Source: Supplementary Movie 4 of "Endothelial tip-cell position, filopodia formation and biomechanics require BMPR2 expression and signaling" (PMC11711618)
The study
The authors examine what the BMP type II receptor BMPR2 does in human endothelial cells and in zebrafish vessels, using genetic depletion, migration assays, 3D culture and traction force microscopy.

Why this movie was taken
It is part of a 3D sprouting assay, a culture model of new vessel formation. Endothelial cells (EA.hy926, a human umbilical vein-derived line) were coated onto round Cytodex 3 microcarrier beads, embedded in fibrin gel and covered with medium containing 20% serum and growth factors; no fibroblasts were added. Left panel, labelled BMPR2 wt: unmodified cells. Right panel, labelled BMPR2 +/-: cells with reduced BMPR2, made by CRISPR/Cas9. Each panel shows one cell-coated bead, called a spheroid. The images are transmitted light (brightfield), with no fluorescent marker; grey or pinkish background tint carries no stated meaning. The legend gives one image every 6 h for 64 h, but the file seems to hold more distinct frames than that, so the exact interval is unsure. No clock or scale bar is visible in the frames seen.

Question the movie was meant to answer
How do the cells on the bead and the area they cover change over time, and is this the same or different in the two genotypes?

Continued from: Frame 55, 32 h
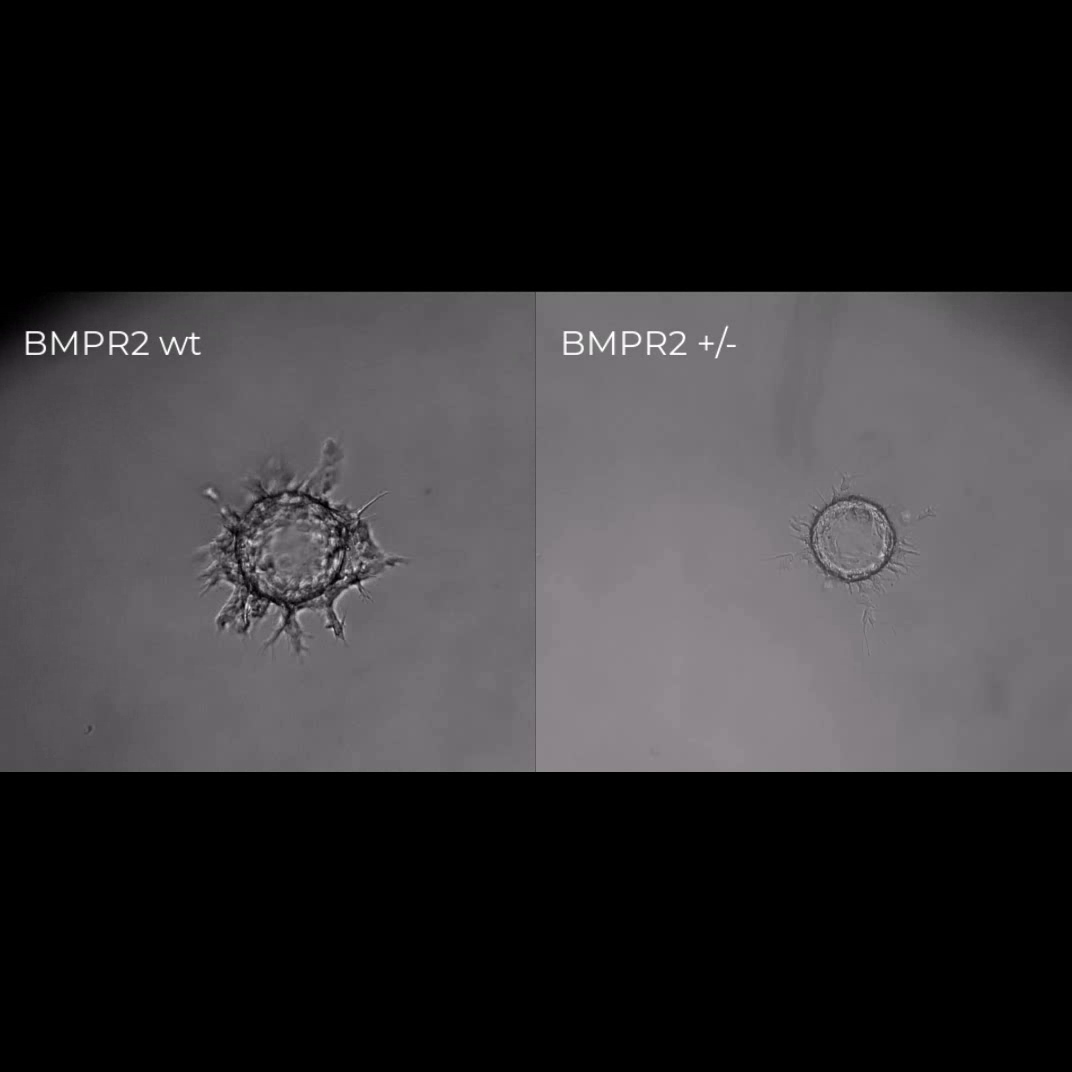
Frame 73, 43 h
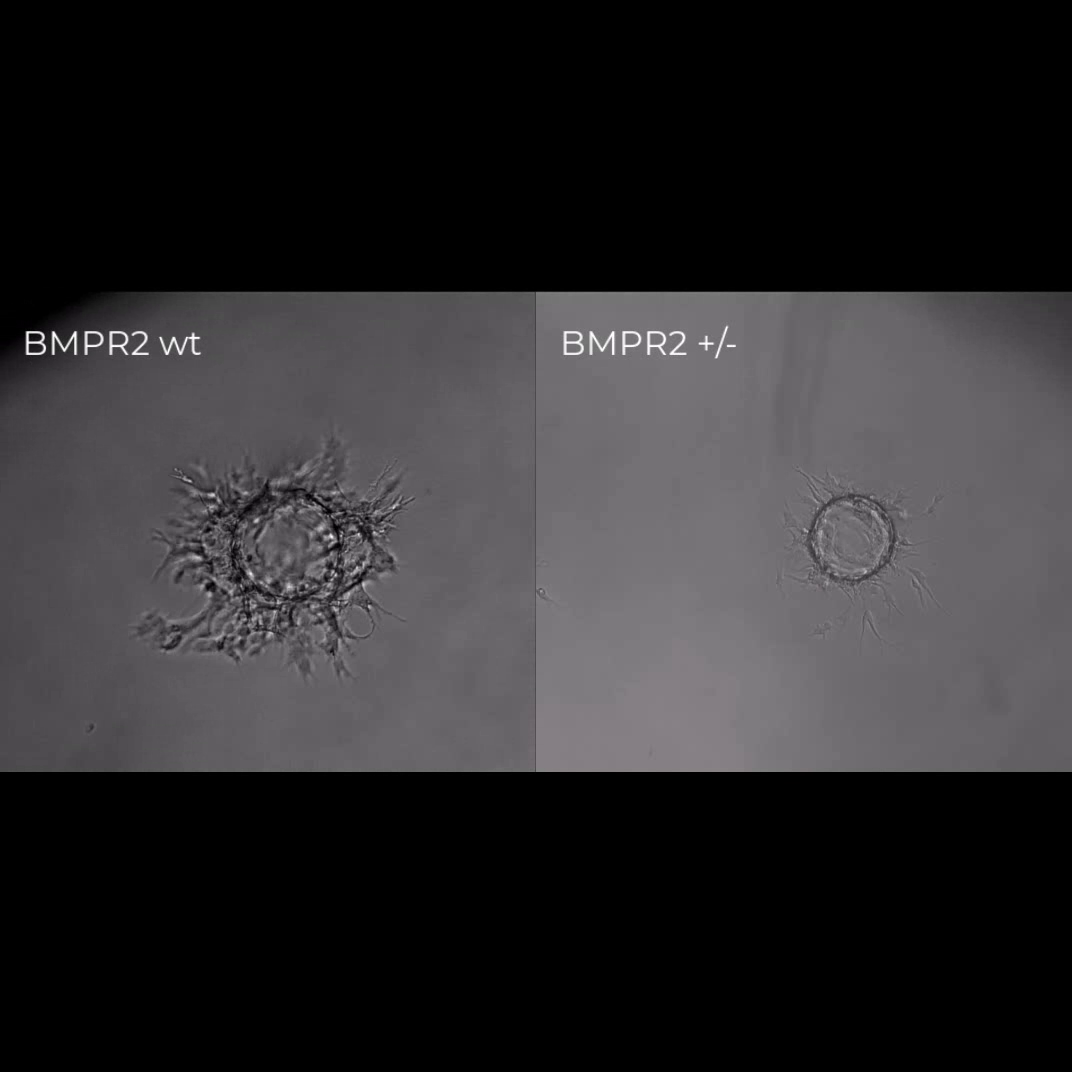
Wild-type cells are now invading as a broad, connected front, while BMPR2 +/- cells keep leaving as thin, separate ones. From about 36 h the wild-type sprout on the lower flank thickens, merges with its neighbours and pushes out a branched tip, with a smooth, arched edge as expected of cells under shared tension. Nearby processes enclose two rounded gaps by 39 h, perhaps by meeting; one open loop is still plain at 43 h, and brightfield cannot show a junction or lumen. The opposite wedge's pointed tip has drawn back into a blunt end, so invasion includes retraction, while a brush of fine processes grows on the flank just above it.

The mutant's lowest process shortens, then becomes an inverted V with no visible link to the coat, making little net advance. A spindle-shaped body beside it and the small star-shaped body on the upper flank also seem isolated, and several long, slender cells now stand out from the rim without merging. Few followers join any of them. Weak cell–cell coupling would fit, although faint links may be hidden.

Wild-type reach, about 3.3 bead radii from the centre, now slightly exceeds the mutant's, about 3.0, relative to bead size.

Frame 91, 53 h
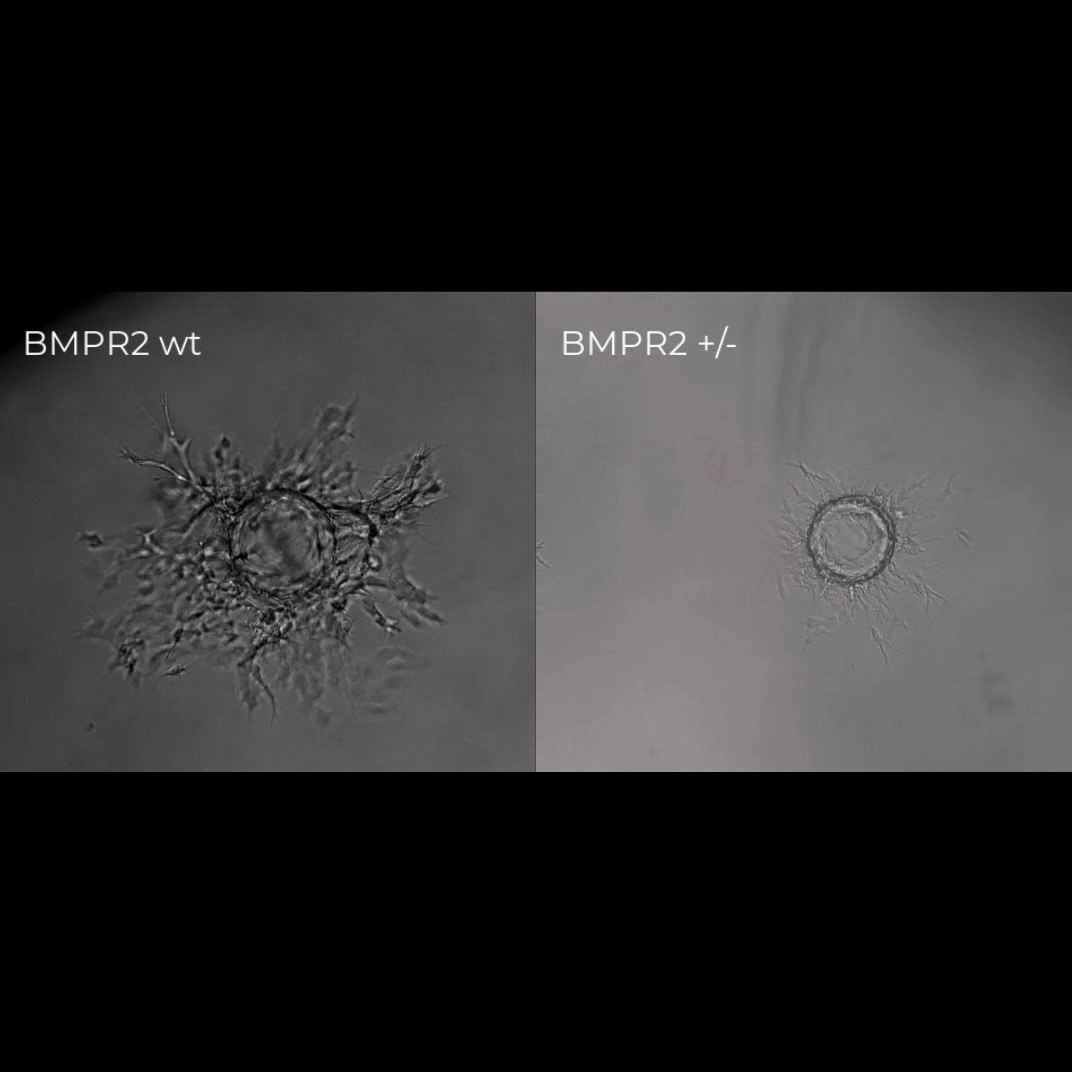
Wild-type cells are now spreading outward as a branching, open network, while BMPR2 +/- cells add area more slowly and move mainly as individuals. The wild-type lower front reaches further at each step from 46 h, but its smooth arch breaks up into strands and elongated bodies with gaps between them. My picture of a connected front therefore held only briefly: some edge cells now look loosely joined or separate. On the opposite side, the brush of processes above the blunt wedge grows into a thick forked bundle, so this outgrowth starts beside the retracted tip rather than from it. The long-standing thin sprout on the upper flank lengthens and is joined by a second branched arm by 53 h. Rounded bright bodies lay beside it at 46 and 50 h and could have been dividing or dying cells. Migration probably combines with proliferation to supply so many cells, though no division is clear.

In the mutant, the star-shaped cell becomes a Y-shaped figure by 46 h, then two separate slender bodies by 50 h, so it may have been two cells or have divided. One of them, a spindle, lies further out and alone by 53 h. The inverted-V cell extends a long fork, then shortens with little net advance. More slender cells surround the mutant bead, but they stay mostly apart. BMPR2 +/- cells can thus polarise and migrate, but few follow, consistent with weaker coupling or fewer cells on this smaller bead.

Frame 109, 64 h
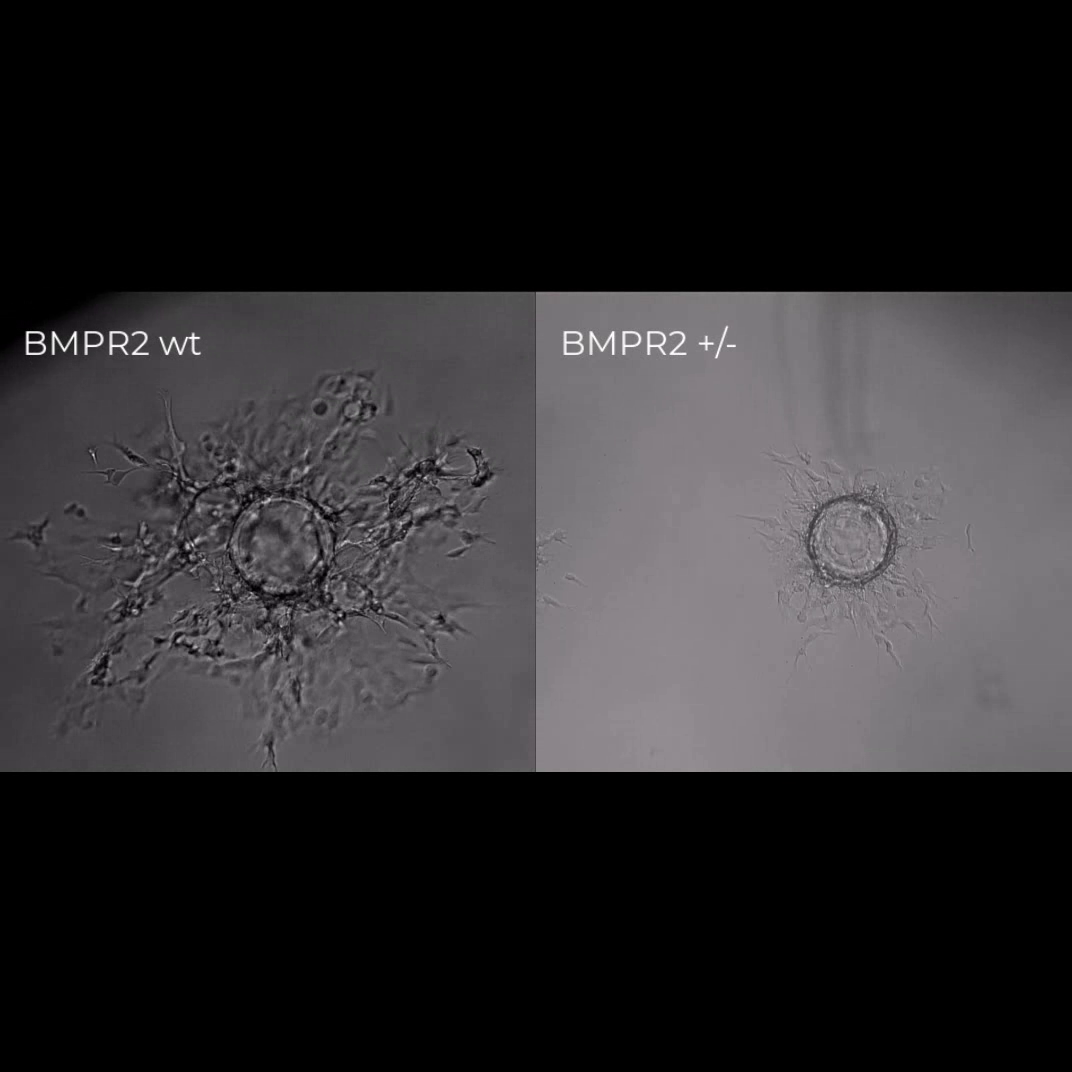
Wild-type cells keep dispersing through the fibrin while pulling into cords, so their covered area grows again. Cells near the lower flank, densely packed at 53 h, thin out by 64 h into strands around cell-poor spaces, some arched as if under tension. Actomyosin contraction and fibrin degradation could both open such spaces; brightfield cannot show whether any is a lumen. The forked bundle on the opposite side becomes a long, knotted cord with a hooked end, and a star-shaped cell now lies well ahead of the network, probably detached. The lower front reaches the image edge, so measured area would be underestimated.

BMPR2 +/- cells are not arrested: more slender, branched cells surround the bead on all sides, with a few rounder ones among them, but they form no thick cords. The lone spindle cell gains little ground, staying at about 2.8 bead radii from the centre. Cells at the panel's left edge probably come from another bead. Final reach is about five bead radii in wild type and just over three in the mutant, fitting reduced collective invasion, although one differently sized bead per genotype cannot establish the cause.

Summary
Endothelial cells coating a bead sprout by gripping and degrading fibrin, then pulling themselves outward while followers remain attached. BMPR2 might influence this through SMAD signalling or the cytoskeleton; neither is visible here. Until 7 h, both genotypes reshaped their coats without invading, and the mutant's early bulges flattened by 4-7 h. At 11 h BMPR2 +/- cells already had a hair-thin process in the gel, while the wild type showed at most a faint stub; by 14 h both had clear processes. Wild-type cell bodies soon followed, and between 25 and 28 h invasion spread around most of the bead. By 43 h these cells formed broad, apparently connected outgrowths. From 46 h the front loosened into strands, cords and some apparently separate cells, which reached the image edge by 64 h. BMPR2 +/- cells made mainly thin processes at first, and by 32 h a few slender cells lay apart in the gel. They kept adding cells to 64 h but built no thick cords. Processes in both genotypes sometimes withdrew, so invasion was not steadily outward.

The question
Partly answered. Both genotypes enlarge their covered area, and the mutant starts no later, but wild-type cells invade further, more densely and in thicker groups. The 0 and 4 h frames show no outgrowth, 11 h shows the first mutant process, 21 h shows processes in both, and 43 and 64 h show the divergence. By 64 h the outer envelope is about 14 times the starting bead area in wild type and 7 times in the mutant, including empty gel; the cell-covered area has grown roughly eightfold and between three- and fourfold. The movie alone cannot establish that BMPR2 loss is the cause: it shows one bead per genotype, the mutant's is smaller, low contrast may hide thin cells, and the wild-type front leaves the field. It holds 19 separate images, about 3.6 h apart if the span is 64 h, so onset times are coarse. The companion Supplementary Movie 5 helps: on shared beads the cells in the gel carry mostly the wild-type label, while the mutant label stays mainly on the bead. Bead size alone is therefore an unlikely explanation.

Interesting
1. Extending a process is not delayed in the mutant: until 32 h its longest process reaches as far as or further than the wild type's relative to bead size. Covered area diverges from about 25-28 h, but the envelopes are still similar at 43 h (roughly 5 versus 4.5 times), and reach separates mainly afterwards. BMPR2 may matter more for sustained cell supply or advance than for initiating protrusions. Confidence is moderate. Nuclear tracking, EdU and death markers on size-matched beads, with BMPR2 rescue, would test this.

2. Mutant cells polarise and leave, but few visibly follow the same paths. Weaker coupling could explain this: in other work, BMPR2-deficient EA.hy926 cells lose VE-cadherin and PECAM-1 from their junctions (PMC6927666). The same study found them stiffer and more contractile, so weak pulling is a less obvious cause, although force may be misdirected in 3D fibrin. Confidence is moderate for the pattern and low for the cause. Live VE-cadherin and actin imaging on mosaic beads, with 3D traction measurements, could separate these explanations.

3. The wild-type bead shifts by about a fifth of its radius by 64 h, while the mutant's moves less than a tenth. A speck elsewhere in the wild-type panel stays put at least to 43 h, when the bead has already begun to move, so drift of the whole image is unlikely. Unequal pulling by the larger outgrowths could drag the bead through softened fibrin. Confidence is low because focus and cells overlying the rim could mimic so small a shift. Fluorescent beads in the gel, with and without blebbistatin, would distinguish traction from these effects.

